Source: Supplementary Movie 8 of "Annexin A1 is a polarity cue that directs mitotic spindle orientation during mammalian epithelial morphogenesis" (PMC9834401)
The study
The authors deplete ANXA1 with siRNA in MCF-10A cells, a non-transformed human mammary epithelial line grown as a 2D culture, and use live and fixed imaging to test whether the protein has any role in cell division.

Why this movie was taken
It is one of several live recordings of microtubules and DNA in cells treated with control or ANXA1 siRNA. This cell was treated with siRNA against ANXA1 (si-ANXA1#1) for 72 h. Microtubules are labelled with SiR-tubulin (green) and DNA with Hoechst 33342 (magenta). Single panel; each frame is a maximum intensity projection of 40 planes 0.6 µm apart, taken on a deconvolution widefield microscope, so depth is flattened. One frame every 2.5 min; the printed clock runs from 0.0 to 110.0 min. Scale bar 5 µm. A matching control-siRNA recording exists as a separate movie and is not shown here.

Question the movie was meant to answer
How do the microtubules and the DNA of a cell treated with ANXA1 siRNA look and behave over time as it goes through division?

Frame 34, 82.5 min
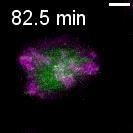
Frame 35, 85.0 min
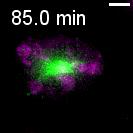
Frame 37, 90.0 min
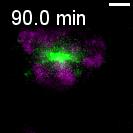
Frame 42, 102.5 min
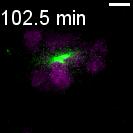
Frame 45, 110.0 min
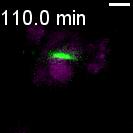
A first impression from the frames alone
The lagging clump becomes the largest, strongest nuclear body, possibly served by a cryptic fourth pole. Seen: the clump loses its bridge to the third group by 87.5 min, enlarges and rounds, and at 110 min is about 5 µm wide and stronger than any polar group. At 90 min a weak SiR-tubulin focus lies on its side toward the third group. Earlier, a weak patch faced the middle pole across the chromosomes. Inference: so large a mass may not be a few merotelic laggards. It could be chromosomes held by a weak fourth pole or a whole plate arm that never separated. Linking the early patch, the 90 min focus and the clump is a guess, and rotation complicates it.

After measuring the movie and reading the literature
Three-poled division leaves a large fourth DNA mass
In one recorded cell dividing toward three poles, a block of DNA about as large in the image as each moving group stays behind beside the central microtubule bundle and ends as the brightest body, but no fourth pole is shown to hold it, and its growing dominance comes partly from the other bodies fading from view.

The decisive tests, DNA content in 3D and kinetochore or centrosome markers, cannot be run on this projection, and the published figure partly disagrees with the movie. What follows is from one cell.

The plate breaks at about 75 min into three groups drawn toward three poles and a fourth block left in the middle. That block is not a small laggard in the image: at 77.5-80 min it holds 24-28% of the projected Hoechst, similar to each polar group, although its border with the third group is arbitrary while they are joined. The bridge falls from 100 to 33 intensity units between 82.5 and 87.5 min and to 5 at 92.5 min. At 110 min the block is about 5 µm wide with about twice the peak intensity of the polar bodies.

Its rise to dominance needs a correction. The clump loses about 40% of its own peak, but the polar bodies lose 70-83%, and total Hoechst falls 73% from 72.5 to 110 min. In control Movie 5 the signal is retained while nuclei spread; here the visible DNA area shrinks. So polar bodies fade from the record through focus, bleaching or display clipping, and late brightness is not DNA content. Width grows only modestly, partly because the overlying bundle thins.

The fourth-pole idea is weak. Both foci are real pixels: one on the right rim for six frames at 10-22.5 min, one at the clump's flank at 90 min. Nothing links them. In between, the third pole is often double, and the third group later has two lobes, so surplus pole material is better placed there. The late focus becomes a streak within one frame and appears as the third pole's own spot fades. A moving centrosome or side bundle is simpler, though neither was followed directly.

The best reading is a plate arm that failed to segregate in a multipolar division; why it failed, and whether ANXA1 loss matters, is untested. None of the five other movies opened has a multipolar anaphase, so repetition is untestable. The paper reports multipolar spindles and segregation errors without describing this body. Fig. 4a, probably the same cell rotated, shows one large body at the bridge end and two smaller ones, which warns that overlap may produce the apparent fourth. Unseparated sisters and four nuclei from a tripolar spindle are already documented in transformed cells (PMC2289843).

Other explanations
1) A weak fourth pole serves the clump (about 10%). For: four to five green maxima at 10 min, a weak right-rim focus for 6 frames, a 90 min focus at the clump's flank. Against: nothing links 22.5 to 90 min; the third (upper-right) pole is itself double in most frames from 22.5 to 75 min and the third group ends two-lobed, so extra pole material is better placed there; the late focus becomes a streak in one frame.
2) The 90 min focus is the third pole's centrosome moving inward, or a side bundle of interzonal microtubules (together about 80% for that focus; untested). For: outlying third-pole spots (98,69), (97,68), (92,72), (93,74) fade over 80-87.5 min just before it appears; the lower-left spot also moves toward the bundle, (26,74) to (38,62), 90-100 min. Against: a jump of about 4 µm in one frame, not followed.
3) Apparent size mainly from depth overlap or from being still part of the third group (about 25%). For: maximum projection, lower-left body touches it at 92.5 min and fades, Fig. 4a shows three bodies. Against: already a separate-looking mass at 77.5-80 min when lower left is several µm away, and the C-R line is at background at 92.5 min.
4) A few ordinary merotelic laggards (about 10%). Against: about a quarter of projected DNA.

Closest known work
Nearest, opened in passages: PMC2289843. Multipolar mitoses in cancer lines and HEK293 often exit with some sister chromatids unseparated, giving near-random distribution; its Fig. 1 legend describes live HEK293 cells going from a tripolar metaphase through two successive segregation events to four daughter nuclei, and from a tetrapolar metaphase to three nuclei. Same: pole and nucleus numbers disagree, nondisjunction is frequent. What is left as new: only that one siRNA-treated MCF-10A cell shows a large central body beside one bundle; no new mechanism.
Not opened, search openings only: PMC2719800 (multipolar pole coalescence and kinetochore mis-attachment); PMC5575028 (tripolar mitosis partitions the genome in human embryos); PMC6687892 (premature centriole disengagement, transient multipolar spindles and lagging chromosomes in non-cancerous cells).

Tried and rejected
Late integrated Hoechst as DNA content: rejected, signal falls 73% here but is retained in control Movie 5. Simple area growth: weakened by bundle bleed-through and uncovering. Linking the early patch to the 90 min focus: not supported, no continuity between about 22.5 and 90 min. Half-maximum area of the third group: unreliable, caught one lobe, so box thresholds were added. Fig. 4a was compared by eye with a rotated movie, not registered. 3D content, kinetochore and centrosome tests could not be run.

